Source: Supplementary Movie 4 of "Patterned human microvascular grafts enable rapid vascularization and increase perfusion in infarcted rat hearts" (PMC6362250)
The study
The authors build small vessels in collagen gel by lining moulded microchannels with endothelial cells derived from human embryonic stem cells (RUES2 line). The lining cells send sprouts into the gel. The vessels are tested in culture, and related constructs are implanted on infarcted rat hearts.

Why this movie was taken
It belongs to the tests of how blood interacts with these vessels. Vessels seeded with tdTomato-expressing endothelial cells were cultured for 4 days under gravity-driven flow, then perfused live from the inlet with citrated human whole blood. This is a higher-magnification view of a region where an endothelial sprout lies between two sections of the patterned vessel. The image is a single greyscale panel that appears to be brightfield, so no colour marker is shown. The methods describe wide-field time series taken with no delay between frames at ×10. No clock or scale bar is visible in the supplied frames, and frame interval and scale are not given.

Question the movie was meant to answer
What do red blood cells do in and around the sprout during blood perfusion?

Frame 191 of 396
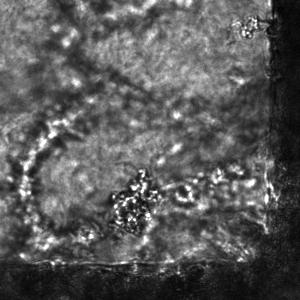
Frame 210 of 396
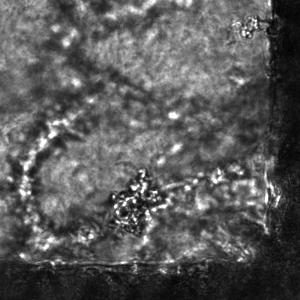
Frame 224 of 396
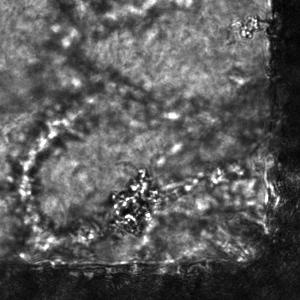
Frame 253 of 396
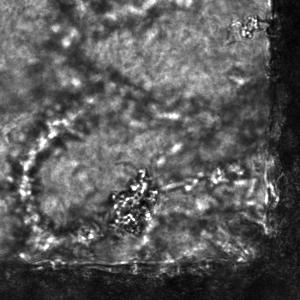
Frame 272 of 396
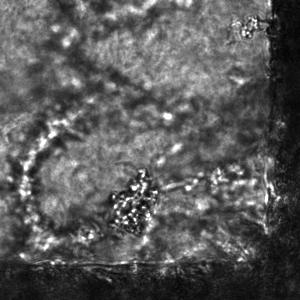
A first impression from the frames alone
Delayed, abrupt opening of a second lumen after a bright body in it creeps and lengthens. Seen: a blurred bright body brightens from about frame 159, creeps away from the vessel, lengthens into a rod by about frames 238-253, rounds up near frame 272 and is no longer at its place by 283, when the band's texture has changed and is moving inward. The band near the vessel is darker afterwards. Inference: a cell or small aggregate may have been wedged in a lumen that was open but jammed, deformed slowly under pressure and then released, letting blood through. Alternatives are a lumen collapsed until pressure rose, or red cells arriving late in a channel that already carried plasma. A creep-then-release sequence would mean that patency in such sprouts is decided by single plugging events, so a static snapshot could miscount perfused sprouts.

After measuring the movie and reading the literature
A body creeps, then slips through a sprout
In one small lab-grown vessel sprout, a cell-sized or slightly larger body crept inward for over 100 frames and then slipped away abruptly, after which blood-like material moved through in bursts that paused at about the same spot and then faded.

Untested first: the band is blurred and unlabelled, so wall position, lumen width, cell type and plane are unknown, and no pressure was recorded.

The movie shows blood in two sprouts beside a patterned vessel. The lower carries cells from the start. The upper is a blurred band, still for about a hundred frames.

The reported event is real, in one body. A spot brightens from about frame 105, creeps inward about 7 px between frames 144 and 235, and lengthens from 7 to 18 px. It shortens, jumps inward at 272, and is gone within a few frames. The site loses 57 grey levels in one frame. Gel, drift and brightness controls are flat.

The idea of one plug that opened the channel holds only in part. The strongest motion does come at or after release. But weak motion on both sides, and darkening near the vessel, begin earlier, so the body did not seal the channel. Saw-teeth near 232 and 268 suggest several cells in file, so some stretching may be a cell joining.

Nor did release settle the matter. Six pulses arrive afterwards; five of six end in a sharp departure from the same place and one fades. Motion nearly stops around 340-350 and after 380. This fits a narrow point that delays each arrival. Three results weaken that: I looked at one chosen window; slow motion continues further in, as a widening would also give; and right-vessel activity peaks close to three of the later bursts, so bursts in the main vessel may drive them. The first body is also brighter than later ones, so it may be a different kind of cell.

A pressure step at 272 itself is unlikely: cells in the lower sprout slow from 0.78 px/frame at frame 240 to 0.53 at 270 and 0.41 at 306. Whether flow was diverted from it is untested; it began slowing by about 216.

The paper explains stopped cells by 'dead-end architecture' and notes cells passing through bridges. The passages read, Fig. 3 and Supplementary Fig. 6 do not describe this event. Movie 3 did not show it by eye (0 of 1).

Transient occlusion by single red cells is known in zebrafish (PMC5747476), and reopening of plugged capillaries in brain. What remains is one unreported, unlabelled example in an engineered human sprout.

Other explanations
1. Flow or pressure bursts from the main vessel: about 0.1 for the release at 272, about 0.3 for the later stop-go. For: upper-band activity correlates +0.48 with the bottom vessel and +0.31 with the right vessel; bottom-vessel activity rises about 10% from about 280; right-vessel peaks lie close to 3 later bursts. Against at 272: lower-sprout speed falls from 0.78 px/frame (240) to 0.53 (270) and 0.41 (306); the right-vessel peak before it is at about 264, not 272. No pressure record; no significance test made.
2. Slow arrival of a blood column in a lumen filled with clear fluid, without a true plug: about 0.3, overlapping the best reading. For: gradual darkening and motion from 160-235. Against: the jump within one frame at 272.
3. Collapsed lumen pushed open: about 0.15. For: texture changes over the band's full width. Against: gel beside it moves only about 0.1 px; wall change inside the blur would be missed.
4. First body a leukocyte, clump or loose endothelial cell: about 0.25. For: far slower than later bodies, and brighter (site mean about 203 against about 137-175 later). No label; later bodies' sizes were not measured.
5. Focus or compression artefact: under 0.03.
6. Flow diverted from the lower sprout: untested. It slows as the upper opens, but from about frame 216 and with its own cell clump.

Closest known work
Nearest opened: PMC5747476 (passages). Zebrafish trunk vessels as narrow as red cells; cells squeeze through and transiently occlude them, and this feeds back on flow. Same: narrow vessels gated by single cells. Differs: quantified, living embryo. Left as new: only one unlabelled example of slow first passage in a stem-cell-derived engineered sprout.
PMC9204343 (opened, passages): microsphere-obstructed brain capillaries reopening. Same: plug then reopening. Differs: injected spheres, brain, hours and longer. PMC6501506 (capillary stalls): tried, not available.
Not opened, from search results: PMC8754422, PMC8962364, PMC12340613 (brain capillary stalls); PMC6190292, PMC13303521, PMC7299978 (red cells in microfluidic constrictions); PMC8876009, PMC6510881 (perfused sprouts on chip).

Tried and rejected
- Pressure step at 272: lower-sprout speed (method returned 0.8 on a synthetic 0.8 px/frame pattern) shows no rise. Vessel activity correlates positively with the upper band, so later flow bursts are not excluded.
- Gel strain as a sign of inflation: none above 0.1-0.2 px outside the band.
- Optical flow in the band: no readable output; no speeds inside the band are claimed.
- Same sequence in Movie 3: not found by eye; no kymograph was made there, so this absence is weak.
- Withdrawn from my first version: that later bodies resemble the first in brightness (they are dimmer), that all later pauses last 5-15 frames (one fades over about 30), and diversion from the lower sprout as part of the novel case.

